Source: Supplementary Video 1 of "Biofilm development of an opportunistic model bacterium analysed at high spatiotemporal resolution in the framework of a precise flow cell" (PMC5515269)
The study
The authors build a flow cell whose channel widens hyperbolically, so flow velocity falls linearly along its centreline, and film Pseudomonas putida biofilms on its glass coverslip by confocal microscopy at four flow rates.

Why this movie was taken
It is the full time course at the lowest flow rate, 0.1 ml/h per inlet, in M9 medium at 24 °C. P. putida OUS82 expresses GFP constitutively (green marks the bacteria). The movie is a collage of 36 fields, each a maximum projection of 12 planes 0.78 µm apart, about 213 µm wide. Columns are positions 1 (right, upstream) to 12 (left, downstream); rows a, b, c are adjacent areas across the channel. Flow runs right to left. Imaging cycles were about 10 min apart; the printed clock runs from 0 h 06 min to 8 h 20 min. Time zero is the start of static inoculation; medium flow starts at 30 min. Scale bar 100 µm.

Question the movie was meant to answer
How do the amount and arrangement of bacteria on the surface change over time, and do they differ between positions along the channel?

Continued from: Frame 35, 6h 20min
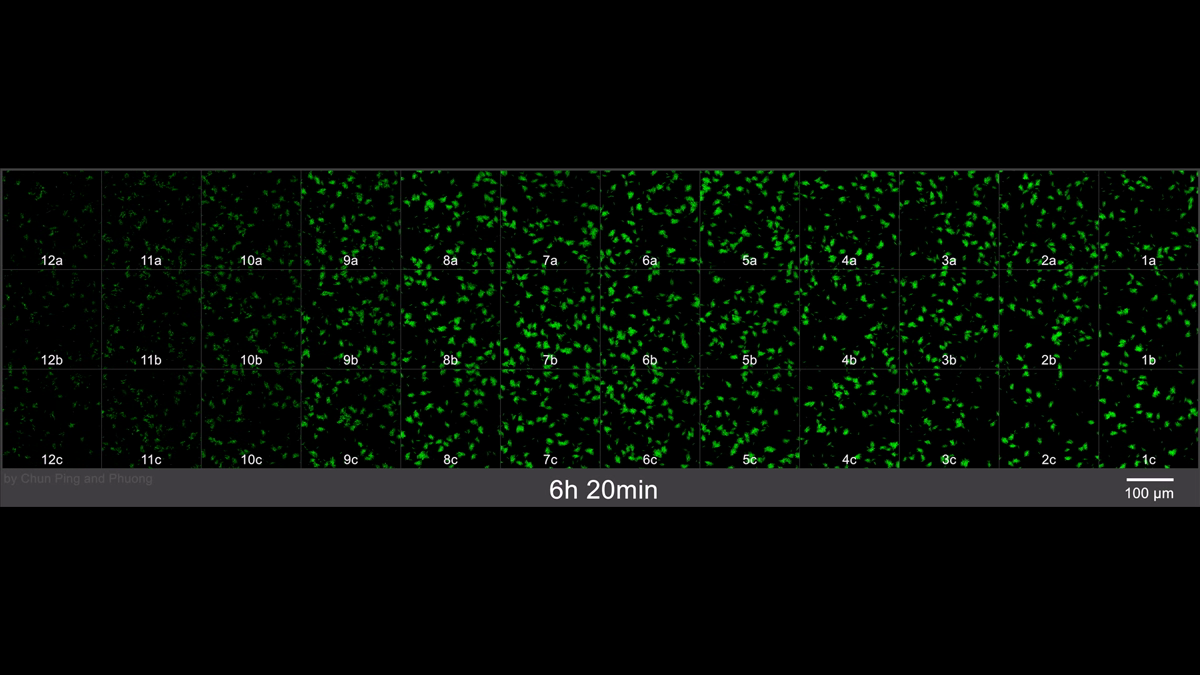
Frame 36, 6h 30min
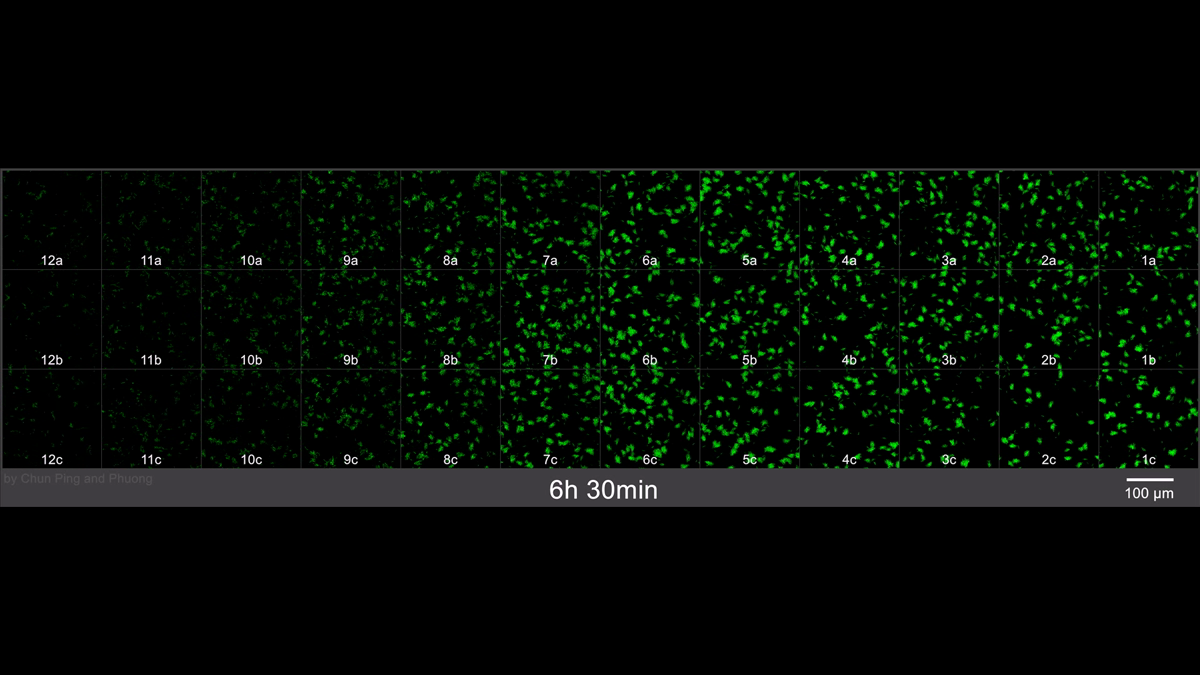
The dispersal front has moved another one to two positions upstream in ten minutes. Position 9 has broken into dim, ragged remnants, position 8 has clearly begun to thin and position 7 is slightly dimmer, while groups from position 6 to the inlet keep growing.

In position 8 the founding sites stay put but the groups open up inside: the large one in upper 8a turns from a filled patch into a cluster with dark gaps. Uniform fading of GFP would keep such groups filled, so I think individual cells are leaving from among their neighbours, probably with some dimming of those that remain.

The groups from position 5 to the inlet gain about 11% in these ten minutes, a pace equal to doubling in roughly an hour, so growth upstream continues unchecked while neighbours downstream let go. If depletion drives the front, that still-rising upstream consumption would be what tips the next position, and carbon or oxygen must already have been near the threshold over much of the channel. Neither is measured here, and departing cells remain unseen.

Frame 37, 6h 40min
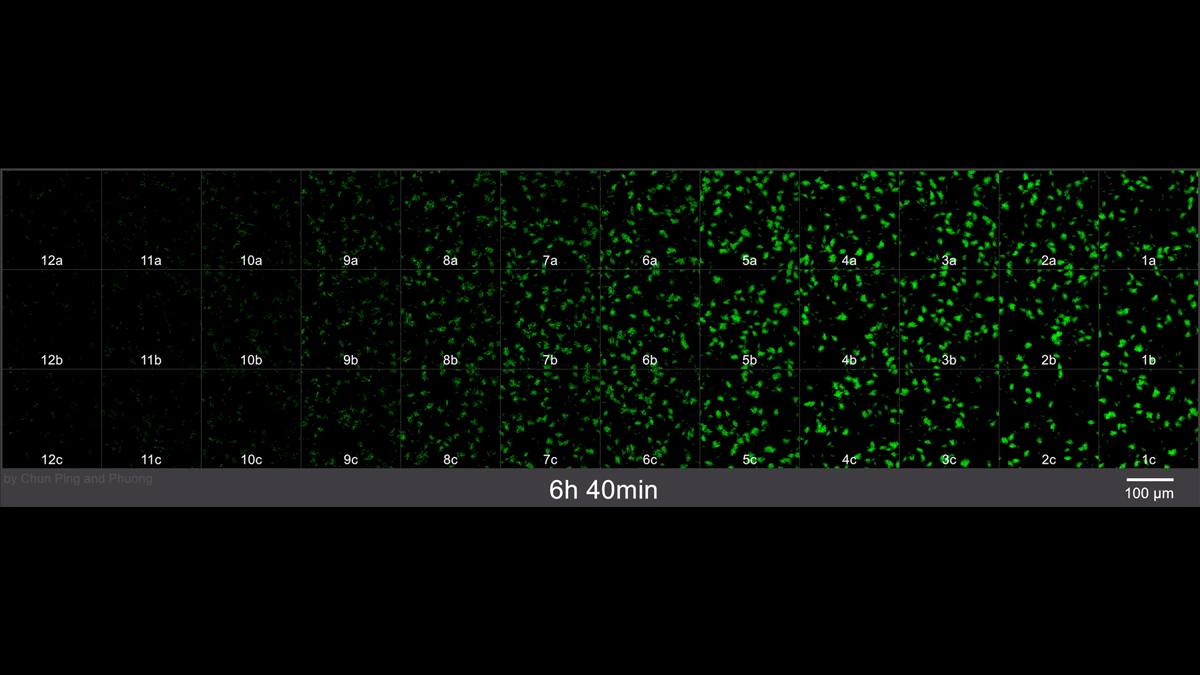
The dispersal front has advanced another one to two positions toward the inlet. Groups in position 7 are now about as dim and open as those in position 8 ten minutes ago, and position 6 has begun to thin. Position 5 has almost stopped gaining, whereas positions 4 to 1 are still growing, and 12 and 11 are nearly dark.

In 7b a compact cluster becomes a loose ring with a dark middle, and large clusters in 6b become ragged, though most keep their sites and overall extent. Attachment therefore probably loosens first, letting cells shift apart or leave from within, before the site empties. Several smaller groups stay compact, but gaps would be harder to resolve there.

The repeated sequence of dimming, opening and fading favours one shared trigger, probably falling carbon or oxygen, over local shear. If the positions are widely spaced samples, the front moves farther than my "crosses whole fields" implied.

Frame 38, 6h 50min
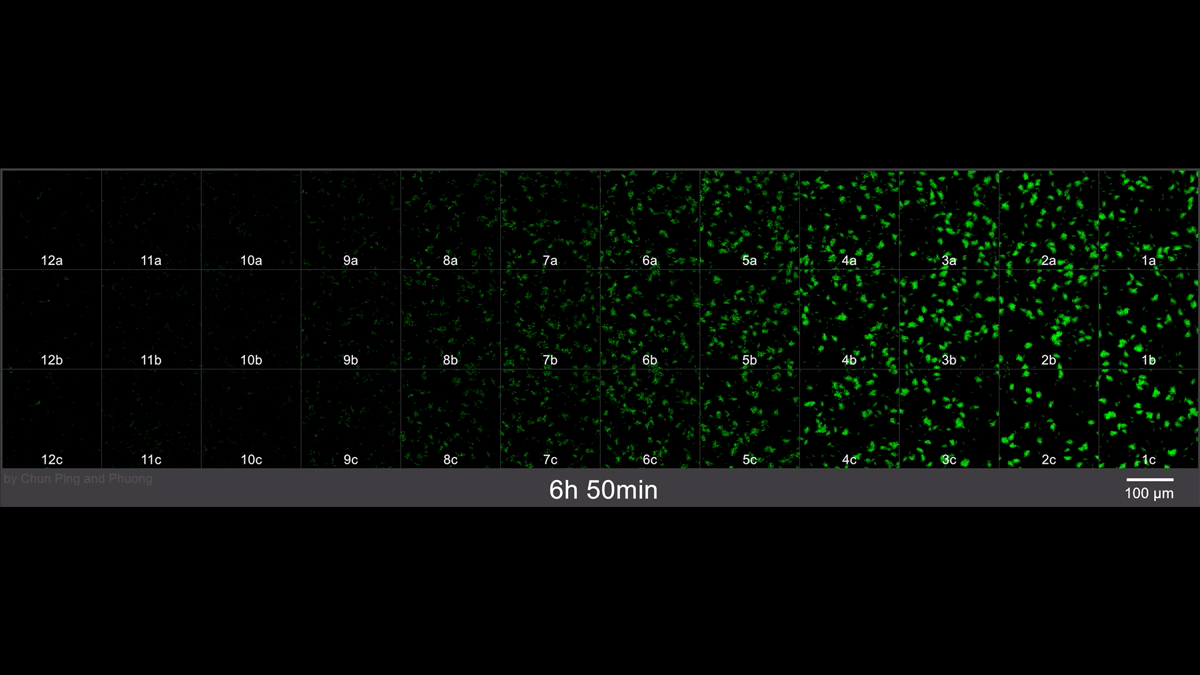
The dispersal front has moved one to two more positions toward the inlet at an undiminished pace. Position 5 has lost about a third of its signal and is now ragged, position 6 has thinned further, and position 4 is slightly dimmer. Positions 3 to 1 hold their filled groups and are still gaining, and 9 is nearly dark.

In 6b the elongated group on the upstream side breaks into a thin, patchy trail; in 5b the large central cluster opens into specks, and in 5a the diagonal chain separates into pieces. Their sites persist, so cells are probably loosening and leaving from within. Compact neighbours dim too, which could mean unresolved loss or weaker GFP fluorescence per cell.

Position 1, long the sparsest, now carries some of the largest, brightest groups. Founder number therefore no longer explains the pattern, as I argued earlier; supply probably does, since these cells meet fresh medium first. P. putida depends on respiration, so oxygen is a plausible limit, as is carbon, but neither is measured.

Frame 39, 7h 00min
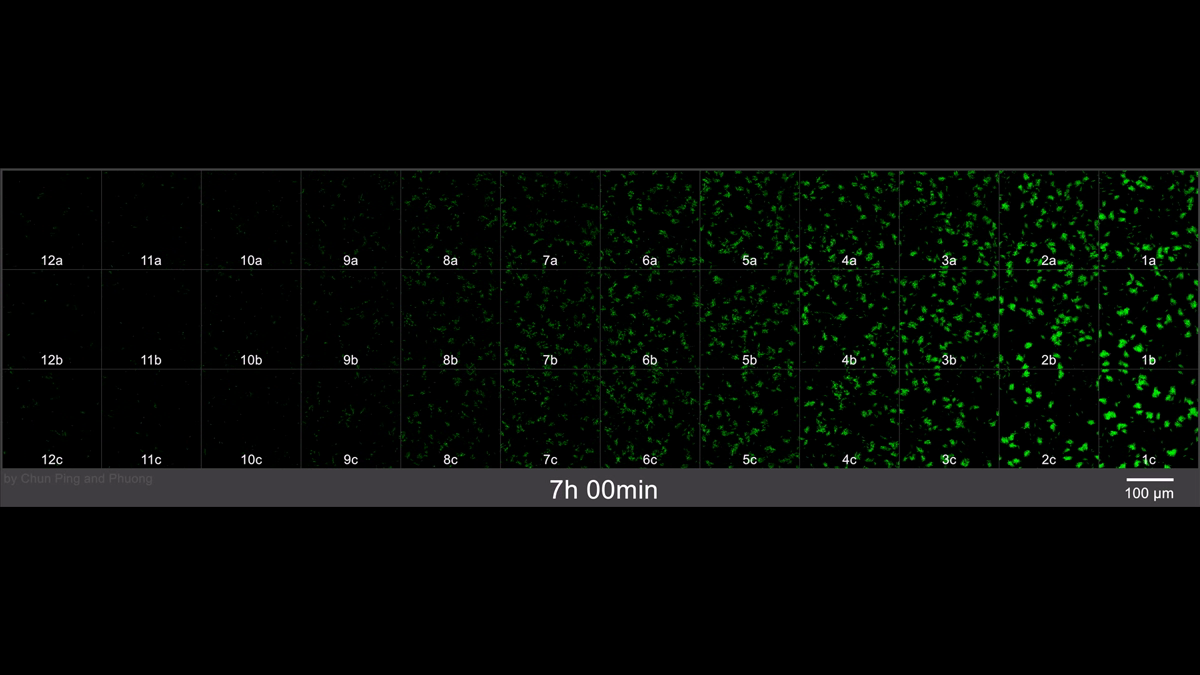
The dispersal front has advanced one to two more positions in ten minutes. Groups in position 4 have turned patchy and dim, position 3 has begun to open, and positions 2 and 1 still hold filled, bright groups.

In 4b the chain of clusters at the lower upstream corner breaks into specks, and in 3a a compact cluster becomes a loose rosette, both on their old sites. Cells are probably losing adhesion to neighbours before the site empties. Opening takes about one cycle, but clearance lags: position 8, which began thinning by 6h 30min, still carries faint remnants, so some cells leave late or stay.

A new faint trail runs downstream from the central group in 4b. It could be departing cells, but one frame cannot show movement.

Persistence nearest the inlet again fits carbon or oxygen supply, with LapA release a plausible but untested step.

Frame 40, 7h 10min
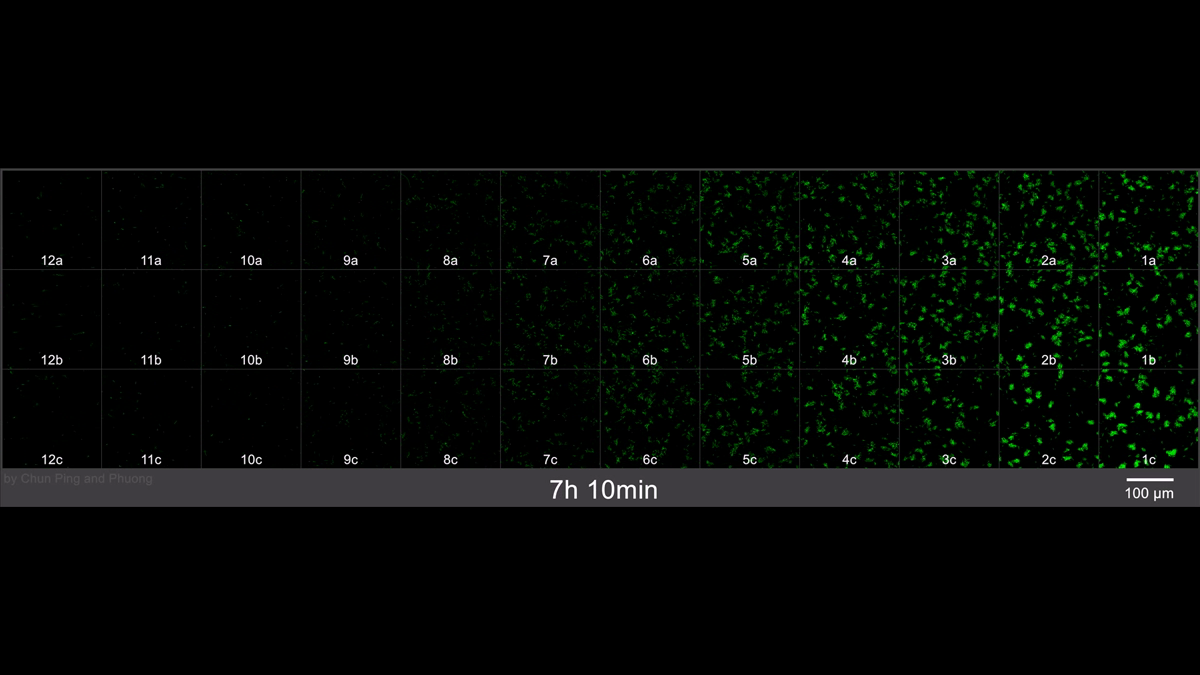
The dispersal front has reached the best-supplied cells, so being upstream delayed the response rather than preventing it. In ten minutes groups in positions 2 and 1 have lost about a quarter of their signal and begun to open. The clusters in lower 2a and central 2b break into ragged pieces, and a large one in upper 1c loosens around a dark middle, all on their old sites. Position 1 opens less than 2a, and many groups in 1c and 2c stay fairly compact, so the response also varies across the channel.

The front has taken about an hour to pass from position 12 to 1, while positions 8 and 7 keep emptying. In position 12, about a third of the few remaining marks are now streaks drawn out along the flow, some much longer than a cell. They are probably loose cells being carried past during the scan, visible where the flow is slowest.

If depletion is the trigger, even the medium at position 1 must now fall below the threshold, probably because of these larger groups and any cells nearer the inlet. A clock tied to local growth or a self-produced signal remains possible. Starvation-triggered LapA release still fits, but weaker GFP fluorescence per cell may contribute.

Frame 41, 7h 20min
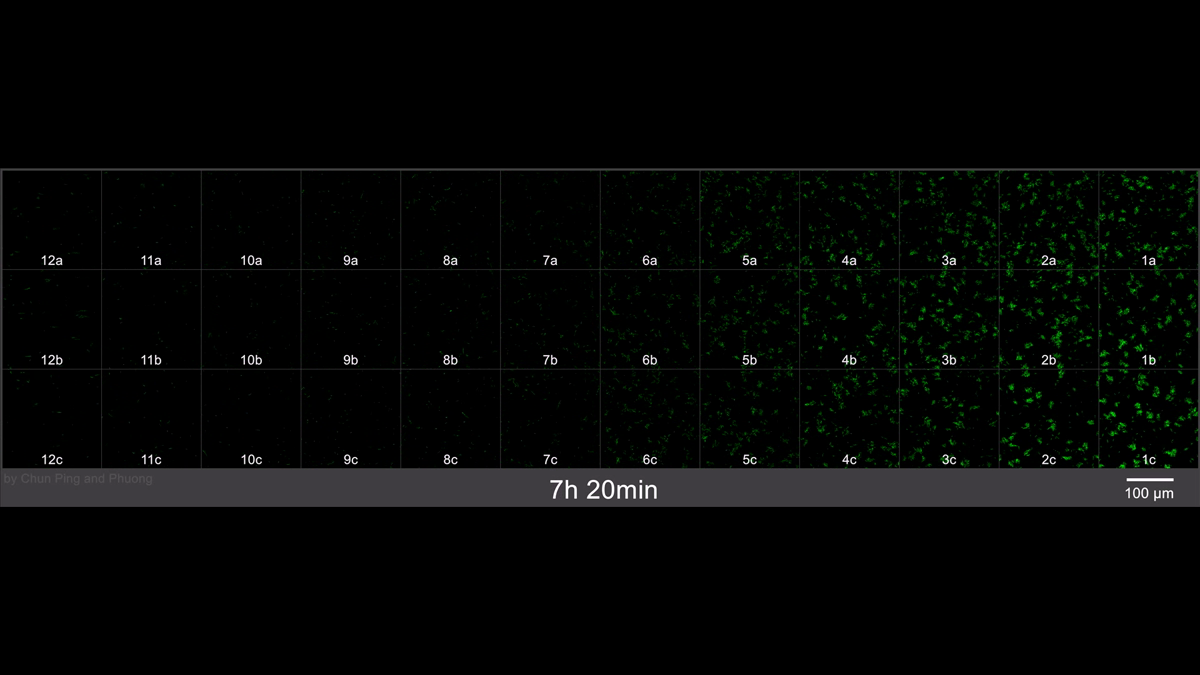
Dispersal now involves every position, with the groups nearest the inlet loosening while those midway along the channel empty. In positions 2 and 1 nearly every group keeps its site but becomes dimmer and more open. The arc in upper 1b becomes a loose ring, and the once compact groups in upper 2c and 1c now show dark gaps, so their resistance at 7h 10min was probably a delay rather than protection.

Behind this opening phase, a clearance phase also moves toward the inlet: position 7 drops to faint specks, position 6 thins strongly, and positions 5 to 3 fade. Position 7 took about 50 minutes from first dimming to near-emptiness, about ten minutes longer than position 9, perhaps because larger groups have more cells to lose. In nearly cleared position 12, half the few marks are now drawn out along the flow, probably loose cells drifting by.

Cells loosening first and leaving later would fit gradual loss of LapA-mediated adhesion, a guess here. The broad dimming may also include weaker fluorescence per cell, so lost signal cannot be read directly as lost cells.

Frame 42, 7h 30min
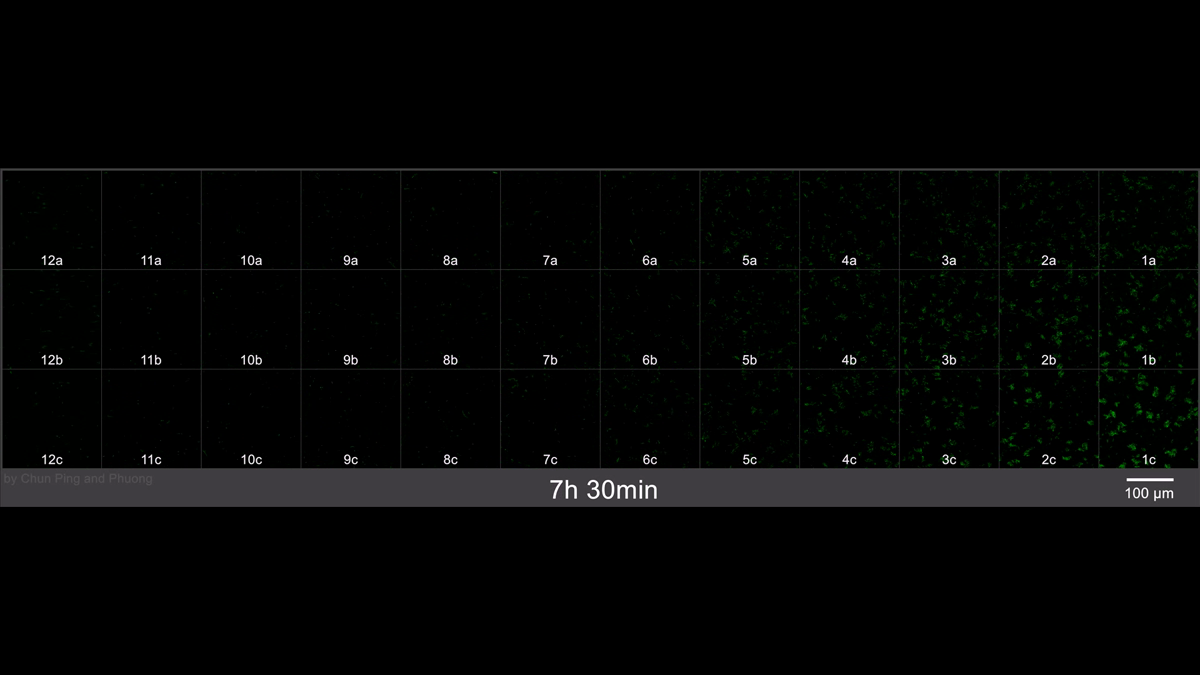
The upstream groups are still loosening, but this step probably exaggerates how much has left. In ten minutes position 6 falls to faint specks, positions 5 to 3 lose more than half their signal, and positions 2 and 1 also drop by about half. Within positions 2 and 1 the drop is deepest in row a, to about a third, and least in row c, where over half the signal remains.

Most groups in 2a, 2b, 3b and 1b nevertheless remain at their old sites with recognisable outlines, dim but not emptied, and the central cluster in 2b opens only a little further. Cells leaving one by one would break outlines up, as happened downstream, so much of this abrupt drop is more likely lower brightness per cell or a slight loss of focus than sudden release. A focus tilted across the channel could also produce the difference between rows, so I would not read row c as better supplied from this frame.

Release is probably continuing at the earlier pace beneath that dimming. Starvation-triggered loss of LapA remains compatible, but nothing here reports it.

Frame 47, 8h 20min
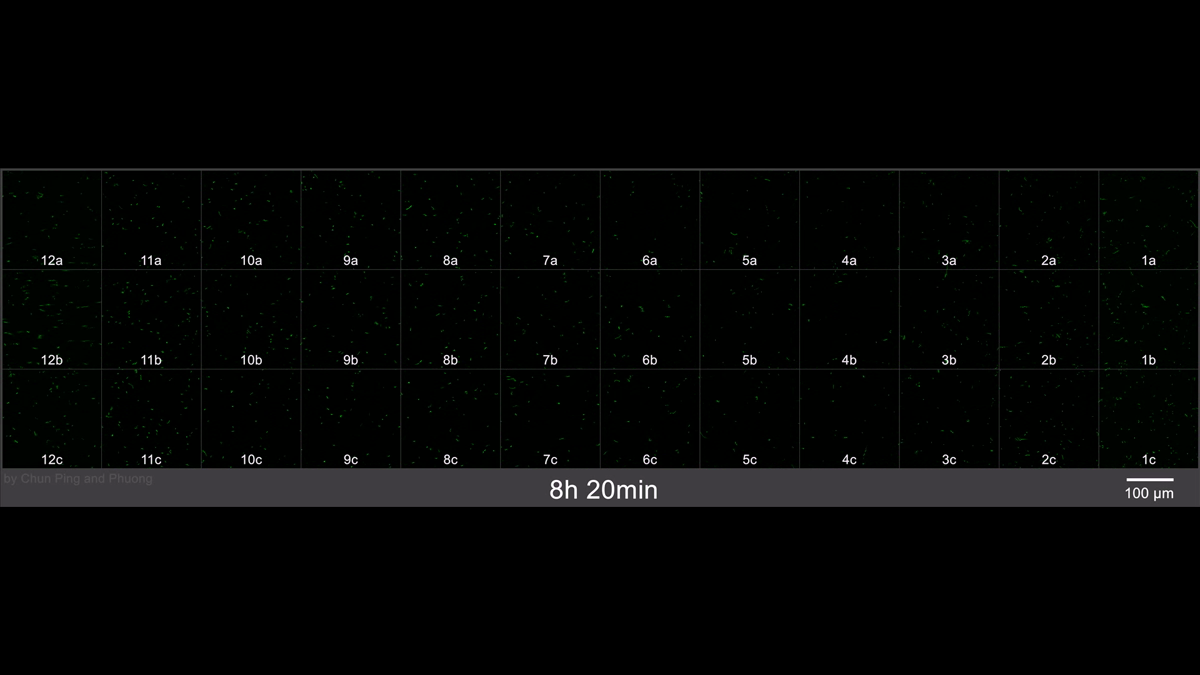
Dispersal runs to completion: the last groups, nearest the inlet, come apart into single rods, while loose cells build up again at the downstream end. Groups in 2b and 1c are still recognisable at 7h 40min, when signal recovers along the channel, so the 7h 30min dip was partly optical. They thin by 7h 50min, break into scattered rods by 8h 00min and have almost gone by 8h 10min. Single rods separating before the sites empty strongly supports cell release over fading GFP.

The remaining population is sparse but uneven. From 7h 40min to 8h 20min rods roughly double in position 11 and rise in 12 to 8, while positions 5 and 4 fall to about a quarter as many as 11; position 1 keeps an intermediate number. Cells released upstream and slowed or recaptured downstream would give this pattern. In position 12 about 40% of marks are drawn out along the flow and almost none across it, as drifting cells would be.

About half the rods or fewer in 1b and 2b match between the last two frames, against over nine in ten founders, so many survivors are probably mobile or weakly held. Being nearest the inlet delayed dispersal without preventing it, which fits a shared depletion threshold. LapG cutting LapA remains a plausible, untested release step.

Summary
*Pseudomonas putida* settles as scattered single cells, grows into small clonal-looking groups, then disperses. Few GFP-marked cells are visible at 6 min. About 70% of those present at 0 h 30 min stay through the start of flow, and until about 6 h nearly all added biomass appears at founders' sites. Division in place is the likeliest cause, though single divisions are not resolved. From about 5 h, faint attached specks multiply between the groups, adding little biomass.

Between 6 h 00 and 6 h 10 min, groups at position 12 dim and fragment. This front moves upstream at a fairly steady pace, reaching position 8 by 6 h 30 min, position 4 by 7 h 00 min and position 1 by 7 h 10 min. Ahead of it groups keep growing, doubling in roughly an hour nearest the inlet. Groups open into loose clusters on their old sites, then empty. By 8 h 10 min sparse rods remain, later most numerous downstream.

Biomass upstream probably depletes carbon or oxygen in the passing medium until each position crosses a threshold. In other work on *P. putida*, nutrient starvation lowers cyclic-di-GMP and LapG cuts the adhesin LapA (PMC5741744). Neither step is visible here.

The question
The movie clearly shows that both amount and arrangement change, and that positions differ. Attached bacteria increase from scattered cells (6 min) to discrete groups (4 h 00 min). They are fullest at about 6 h downstream but only at 6 h 50 to 7 h 00 min nearest the inlet, where position 1 peaks at nearly twice the signal position 12 ever reached. They then fall to sparse single rods (8 h 20 min). Early differences are modest: position 1 is sparsest and the middle densest at 4 h 00 min, a shortfall already present before flow started. Later differences are large and ordered: the downstream end is fading at 6 h 20 min, and only the upstream end keeps filled groups at 7 h 00 min.

It answers the cause only partly. Velocity, nutrient history and founder number all vary along the channel, brightness is an imperfect measure of biomass (a dip at 7 h 30 min partly reverses), and this is one run at one flow rate.

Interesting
Dispersal moves against the flow, crossing twelve positions in a little over an hour. I am confident of the direction, less so of the cause. Three companion movies, presumably at the higher flow rates, also disperse downstream first, but one to three hours later, with a higher peak signal and a sweep of only about 20 to 30 minutes. A delay with better supply fits depletion, but a washed-out secreted signal would also be delayed. Adding carbon or oxygen, or feeding in spent medium, would help separate them. A *lapG* mutant and a cyclic-di-GMP reporter would test the release step.

Groups open from within before emptying, as in 7b at 6 h 40 min. Cells may loosen from neighbours before leaving. I am fairly sure of the opening, but weaker GFP fluorescence may add to the loss. Faster, higher-magnification imaging with an oxygen-independent label would show whether cells leave.

Loose cells seem to reappear downstream. Rods roughly double in position 11 from 7 h 40 to 8 h 20 min, position 12 shows streaks along the flow, and about half the rods or fewer in 1b and 2b match between the last two frames. They may be cells released upstream, drifting or weakly recaptured. I hold the source loosely, because ten-minute gaps hide movement. Tracking at seconds per frame, a non-flagellated mutant and a differently labelled upstream population would test it.

